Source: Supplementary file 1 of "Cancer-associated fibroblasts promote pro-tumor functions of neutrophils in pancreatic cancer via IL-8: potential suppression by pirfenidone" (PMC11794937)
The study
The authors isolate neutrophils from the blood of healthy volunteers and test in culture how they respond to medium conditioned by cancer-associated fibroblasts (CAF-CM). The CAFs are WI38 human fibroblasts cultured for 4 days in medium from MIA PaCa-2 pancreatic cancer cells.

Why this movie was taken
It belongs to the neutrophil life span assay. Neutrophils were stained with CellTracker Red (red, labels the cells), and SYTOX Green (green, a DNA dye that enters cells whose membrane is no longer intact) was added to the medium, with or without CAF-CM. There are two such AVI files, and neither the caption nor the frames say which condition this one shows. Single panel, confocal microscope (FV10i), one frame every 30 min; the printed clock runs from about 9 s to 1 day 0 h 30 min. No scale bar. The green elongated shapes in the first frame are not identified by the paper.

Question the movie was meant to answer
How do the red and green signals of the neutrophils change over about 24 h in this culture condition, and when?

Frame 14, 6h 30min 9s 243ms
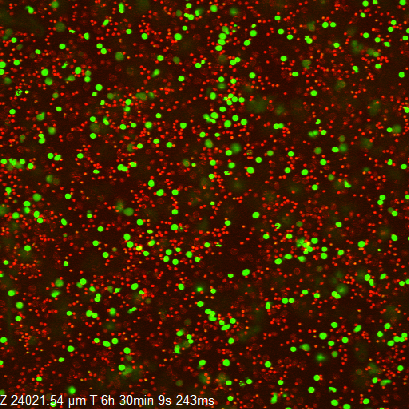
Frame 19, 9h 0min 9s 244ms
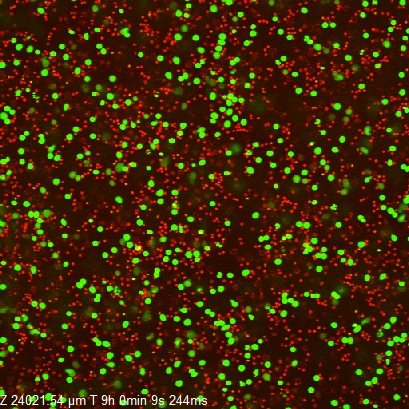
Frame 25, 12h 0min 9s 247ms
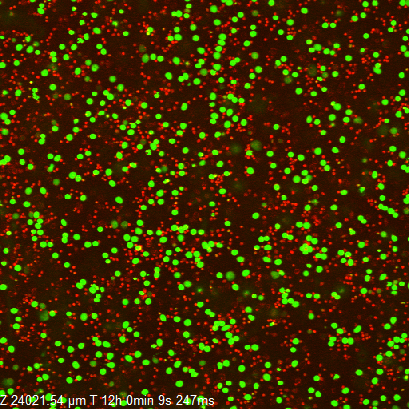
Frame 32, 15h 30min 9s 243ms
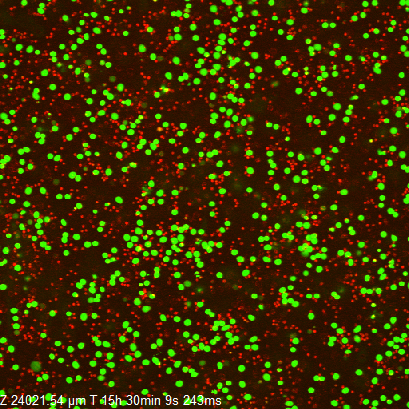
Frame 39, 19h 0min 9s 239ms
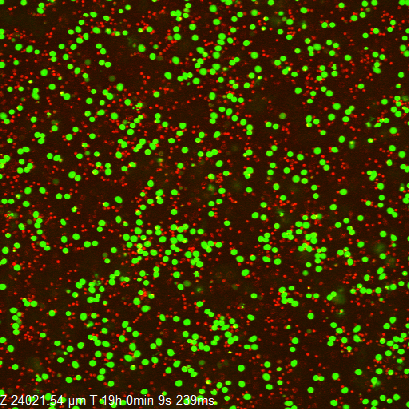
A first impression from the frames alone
The rate of neutrophil loss falls with culture age, leaving a resistant half. Frames: using the counts in the notes, CellTracker-positive, SYTOX-negative cells drop from about 1,790 to 1,420 between 6.5 and 12 h (about a fifth in 5.5 h), then from 1,420 to 1,090 by 24.5 h (a similar fraction in 12.5 h). The per-cell loss rate therefore roughly halves, and lasting SYTOX-positive nuclei accumulate about four times more slowly. Knowledge: neutrophils ageing by constitutive apoptosis in culture would be expected to die at a rising, not falling, rate once MCL-1 runs down. Inference: the population may be mixed, with a fragile fraction lost by 12 h and a resistant one remaining. Alternatively, survivors may receive a signal that builds up in the culture, or the remaining cells may be apoptotic but still membrane-intact. More deaths that leave no lasting nucleus would also slow the SYTOX curve, but not the CellTracker loss.

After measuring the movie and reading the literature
Early neutrophil die-off ends; per-cell loss barely slows
In this 24-hour movie new lasting dead nuclei appear about three times more slowly after the first 12 hours, mainly because an early wave of deaths arising where the red label was already faint (151 of 194 new nuclei at 7-9.5 h, 33 of 96 at 18.5-22.5 h) has run out, while the chance of loss per red cell falls only about 10-20%, not by half.

The claim that each surviving neutrophil becomes about half as likely to be lost is not upheld. With off-green red spots the late/early loss ratio is 0.89 (0.75-1.07) or 0.79 (0.71-0.91) by threshold. Only the most lenient threshold, which mixes in dim cells, shows a halving, and tracked bright cells fall from 0.058 to about 0.036 per hour, of which SYTOX gain actually doubles. A modest slowing is therefore possible. About 48% of red spots remain at 24.5 h (1,055 of 2,176), or 40% for bright ones.

The slower build-up of lasting SYTOX nuclei is real, about threefold (65 to 21 per hour). It is not drift, duplicated frames or crowding: synthetic nuclei are still recovered in 52 of 60 late trials. Part of it reflects briefer events, since short-lived SYTOX tracks become commoner; together the fall is 2.3-fold.

What changes is where new nuclei come from. At 7-9.5 h, 151 of 194 arise where CellTracker was already faint; at 18.5-22.5 h, 33 of 96 do. The fall in dim-origin onsets holds in 8 of 8 settings; the steadiness of bright-origin onsets does not. Radial profiles show a faint, wide cell beforehand. So the reader's mixed population is partly supported, as a mix of onset types. Whether these are subsets or stages is open: looking back, some sites held bright cells 7 h earlier, but looking forward, fading cells did not generally go on to die (9 of 114 against 123 of 1,982).

The companion movie argues against a general law. It has the same early wave sooner, then loss that rises 2.4- to 3.8-fold. By the order of the curves in Fig. 2E this movie is probably the CAF-CM one, so the missing late rise would be the paper's reported life-span effect rather than a resistant half. That is inference from unlabelled files with one field each.

The paper plots flattening living-area curves without comment, and Fig. S4A reports unchanged morphology at 12 h. Early NETosis within 8 h versus slow later death (PMC10138317), flattening before nuclear swelling (PMC10418979) and CAF-CM protection (PMC5859264) are known. What is left is the paired time course. Cause and death type were not tested; annexin V, caspase and citrullinated-histone labels in both conditions would be needed.

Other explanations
1. Intrinsic fragile and resistant subsets (about 0.3). For: visibly different pre-death states. Against: no stable resistant pool in file 3, where bright-cell SYTOX hazard reaches 0.076/h. Untested: early cell motion blocks tracing cells from time 0.

2. Dim cells are a stage bright cells enter (about 0.35). For: in file 3, 32 of 57 dim pre-SYTOX sites held bright red 7 h earlier vs 30% at random dim sites; here 44 of 115 vs 26%. Against: here no excess at 1-5 h. Forward test: of still cells that lost bright red without SYTOX, 9 of 114 gained SYTOX within 6 h vs 123 of 1,982 still-bright cells; in file 3, 6 of 57 vs 473 of 2,720. Only the earliest cohort (4 of 20 vs 25 of 703) supports it.

3. CAF-CM suppresses late death (about 0.75, compatible with the best explanation). For: late bright-cell SYTOX hazard 0.017 here vs 0.076/h in file 3; Fig. 2E. Against: unlabelled files, one field each; fields could differ otherwise.

4. More late deaths leave no lasting nucleus (about 0.3, raised). For: brief SYTOX tracks rise from 15 to 36/h by frames 21-31. Against: they fall back to 23/h, and disappearance without SYTOX falls.

5. Occlusion and dye fading bias red counts (about 0.6 as a contributor). For: green mask 12% to 25%, red spot area 8 to 6 px, trend changes with threshold. Against: synthetic nuclei are recovered late.

6. Remaining red cells apoptotic but intact: not testable here (about 0.5 for a large share).

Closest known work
Nearest opened: PMC10138317 - gradient-isolated human neutrophils show NETosis within 8 h (12 to 17 micrometres in 40 min); gently isolated ones turn annexin V/PI positive slowly over days. Same early swelling versus slow later death; differs in comparing isolation methods.
PMC10418979 (opened): added activators make neutrophils flatten to about 15 micrometres, then nuclei swell and rupture by 2-4 h; a match in appearance for dim wide cell then large nucleus, but stimulated and fixed.
PMC11794937 (opened, source): area curve only.
PMC5529471 (opened): SYTOX area separates NETs from other death, 4 h.
PMC5458474 (opened): spontaneous early NETs without serum, prevented by 2% serum, which speaks against that cause if 10% FBS was present here.
PMC5859264 (opened): liver-cancer CAF-CM lowers neutrophil apoptosis and raises MCL-1, to 12 h.
PMC10828393 (opened, passages): baseline apoptosis and NETosis staining method.
Left as new: only the per-cell time course of two onset types in paired, probably CAF-CM and control, 24 h movies.

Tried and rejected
A check gave no output and was rerun as a check. Rejected: masked counts alone as a hazard; area-corrected counts alone (over-correct); drift, duplicated frames and missed crowded nuclei as causes; unstained-cell origin. Not upheld: my first claim that compact-cell deaths are flat (depends on the threshold), and that bright cells fade into the dim state before dying (forward test). The same pipeline detects a 2.4- to 3.8-fold hazard rise in file 3, so it can see a change when there is one.

